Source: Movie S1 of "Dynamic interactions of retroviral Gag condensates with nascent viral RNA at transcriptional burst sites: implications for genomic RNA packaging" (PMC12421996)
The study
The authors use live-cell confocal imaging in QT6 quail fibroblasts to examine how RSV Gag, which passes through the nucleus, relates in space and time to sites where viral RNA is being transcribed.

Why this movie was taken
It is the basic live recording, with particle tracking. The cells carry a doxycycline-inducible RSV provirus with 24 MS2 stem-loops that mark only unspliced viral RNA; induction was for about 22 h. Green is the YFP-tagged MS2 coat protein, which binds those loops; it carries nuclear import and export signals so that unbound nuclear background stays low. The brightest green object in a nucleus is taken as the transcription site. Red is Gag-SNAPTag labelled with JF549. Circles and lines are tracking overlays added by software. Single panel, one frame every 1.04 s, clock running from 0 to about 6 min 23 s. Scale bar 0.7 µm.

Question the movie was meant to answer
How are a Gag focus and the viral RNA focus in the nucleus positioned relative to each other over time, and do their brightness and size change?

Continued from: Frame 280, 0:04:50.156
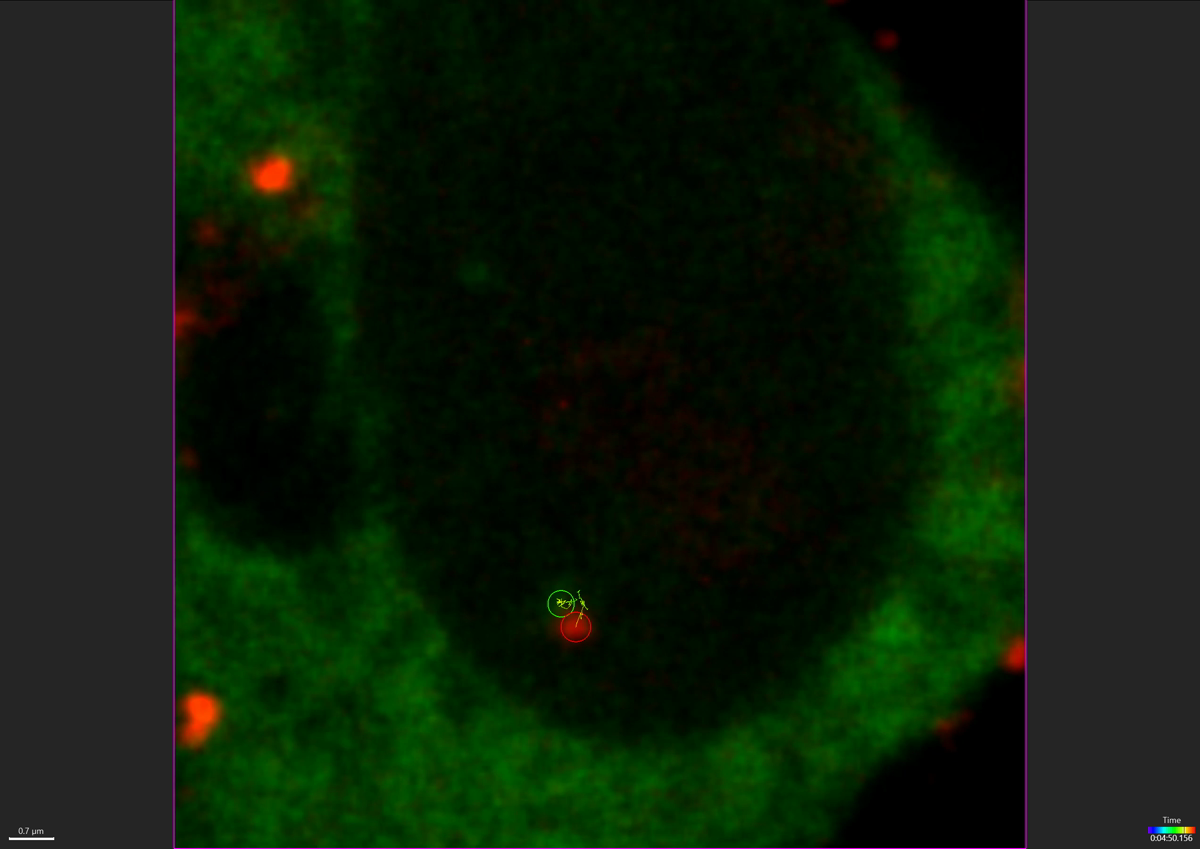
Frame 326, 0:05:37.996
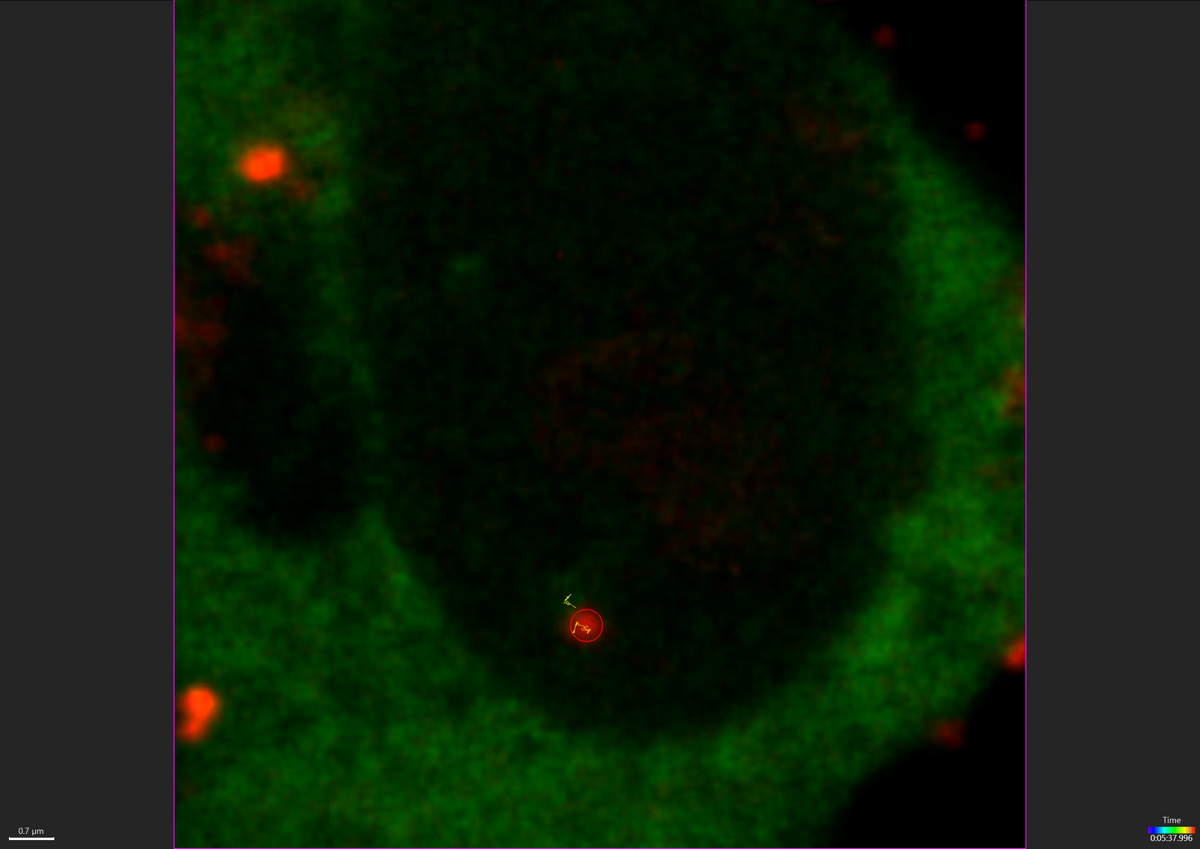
The tracked RNA site thins into a haze and drops below detection while Gag stays and strengthens, so Gag does not need a compact RNA focus to remain in this neighbourhood. The RNA lies about 0.4–0.5 µm from Gag until the tracker loses it at about 20 s and does not recover it. A faint, broad coat-protein patch about a micron wide lingers at its site. Transcription may have paused while its transcripts dispersed or were spliced, since genes commonly fire in bursts. Alternatively the site may have moved out of focus, which would also blur it. Bleaching explains little, because the Gag-free RNA focus keeps its brightness and compactness over the same interval.

Gag dips briefly at about 7 s, recovers, then roughly doubles after the RNA is lost, peaking near 38 s and remaining bright, while moving only about 0.2 µm overall. It may be gathering more Gag, or moving into focus as the RNA leaves it. No compact RNA signal travels with Gag, so export of a packaged genome is not shown, and my RNA-tether idea weakens in favour of a chromatin cage or separate nuclear anchor.

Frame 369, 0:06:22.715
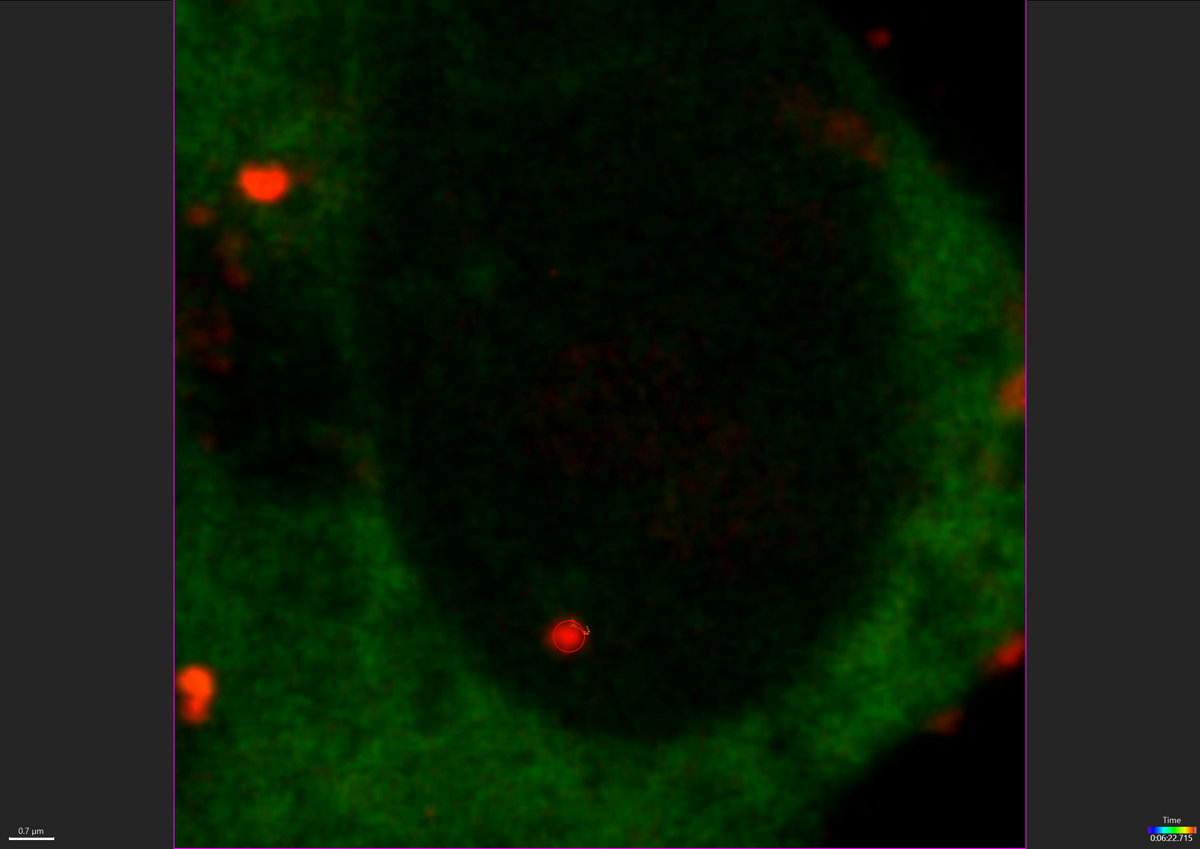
Gag outlasts its RNA partner here: the tracked RNA is not detected again and its residual haze thins almost to background, yet the Gag focus stays bright in the same part of the nucleus. A visible RNA spot is therefore not needed to hold it or keep it assembled. Gag barely moves for about 15 s, then shifts about 0.3 µm alongside the nearby envelope, keeping about 1.3 µm from it. The nuclear outline is nearly still, so whole-nucleus drift is an unlikely cause. Gag remains well inside the envelope with no RNA visibly travelling along, so export is not shown. It ends slightly brighter, through focus or added Gag, without becoming more compact.

Across the movie, Gag repeatedly met and left one RNA site for minutes, which favours transient contacts within a confined chromatin neighbourhood over stable binding. In earlier work, nuclear foci of an export-deficient RSV Gag also showed obstructed diffusion (PMC4562304). Brightness fluctuated without a clear link to contact. The tracked RNA was the brighter nuclear RNA focus for most of the recording, so it is a good, though unproven, candidate for the transcription site.

In the cytoplasm, the putative vacuole narrows in this plane as cytoplasm occupies its lower margin.

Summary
Host polymerase transcribes the RSV provirus; unspliced RNA serves as Gag mRNA and as the genome Gag must package. Gag entering the nucleus could meet that RNA near its origin. Here a nuclear Gag focus stayed within about a micron of its starting point for over six minutes, repeatedly meeting and leaving one RNA spot. They overlapped early, separated to about 0.65 µm and reunited by 0:50, cycled again through about 2:15, and stayed 0.3–0.55 µm apart from about 2:20 to 3:47. They rejoined by 4:01 and were apart again by 4:50. The RNA spot lost over half its peak within ten seconds near 4:35–4:45, spread into a haze and was last tracked at 5:10; Gag remained, brightened and ended bright at 6:23. This favours transient contacts in a confined chromatin neighbourhood over rigid coupling; nuclear foci of an export-deficient Gag also showed obstructed diffusion (PMC4562304). Coat protein bleached steadily, but the nearby Gag-free RNA focus did not fade when the tracked RNA did, so bleaching does not explain that loss. Gag export with RNA was not seen.

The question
The movie answers position clearly in one plane, and brightness and size only partly. Gag and RNA overlap at 0:51, sit apart at 3:14 and 4:50, and Gag is alone at 6:23, so proximity is recurrent but not constant. Gag dims by nearly half in the first 20 s, fluctuates, then ends at least twice as bright as at 0:00 without growing wider, although diffuse nuclear Gag halves. The RNA sharpens and more than doubles in peak by 0:22, then stays strong, even as background coat protein bleaches, until about 4:35. It is dim and broad both at the start and after 4:45, when Gag is sharp and bright. This pattern suggests the two may lie at different depths, so overlap in this plane may overstate contact and focus could account for part of both changes; Gag recruitment and a transcriptional lull remain possible. Neither change follows contact consistently. In another cell of this study (Movie S3), RNA beside a Gag focus also dropped out of tracking and returned while bright Gag-free RNA foci persisted. From about 0:40 to 4:35 the tracked RNA outshone the Gag-free focus, often about twofold, so it fits the transcription-site rule, though two active proviruses are possible.

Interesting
First, diffuse Gag occupies one irregular nuclear region throughout, probably the nucleolus, fading to about half. It could be a reservoir exchanging with the focus; nucleolar Gag of an export mutant exchanges rapidly with other nuclear Gag (PMC4562304). I am moderately confident of the enrichment, less so of the identity. A nucleolar marker and photobleaching of that region would test both.

Second, Gag puncta repeatedly line a compartment poor in coat protein beside the nucleus (0:51, 3:14). They may mark endosomal trafficking, degradation or assembly on internal membrane. I am fairly sure of the association, unsure of the compartment. Endosomal and lysosomal markers, a membrane-binding Gag mutant and correlative electron microscopy would help.

Third, an elongated Gag patch appears at the nuclear margin, opposite the tracked focus, faint from about 4:02 and plainer at 6:23. It could be Gag entering, leaving or gathering at the envelope, or cytoplasmic Gag overlapping the margin. Confidence is low in a single plane. Fast three-dimensional imaging with a lamin marker, with and without CRM1 inhibition, would distinguish these, and would also show whether Gag and RNA truly share a depth when they overlap.

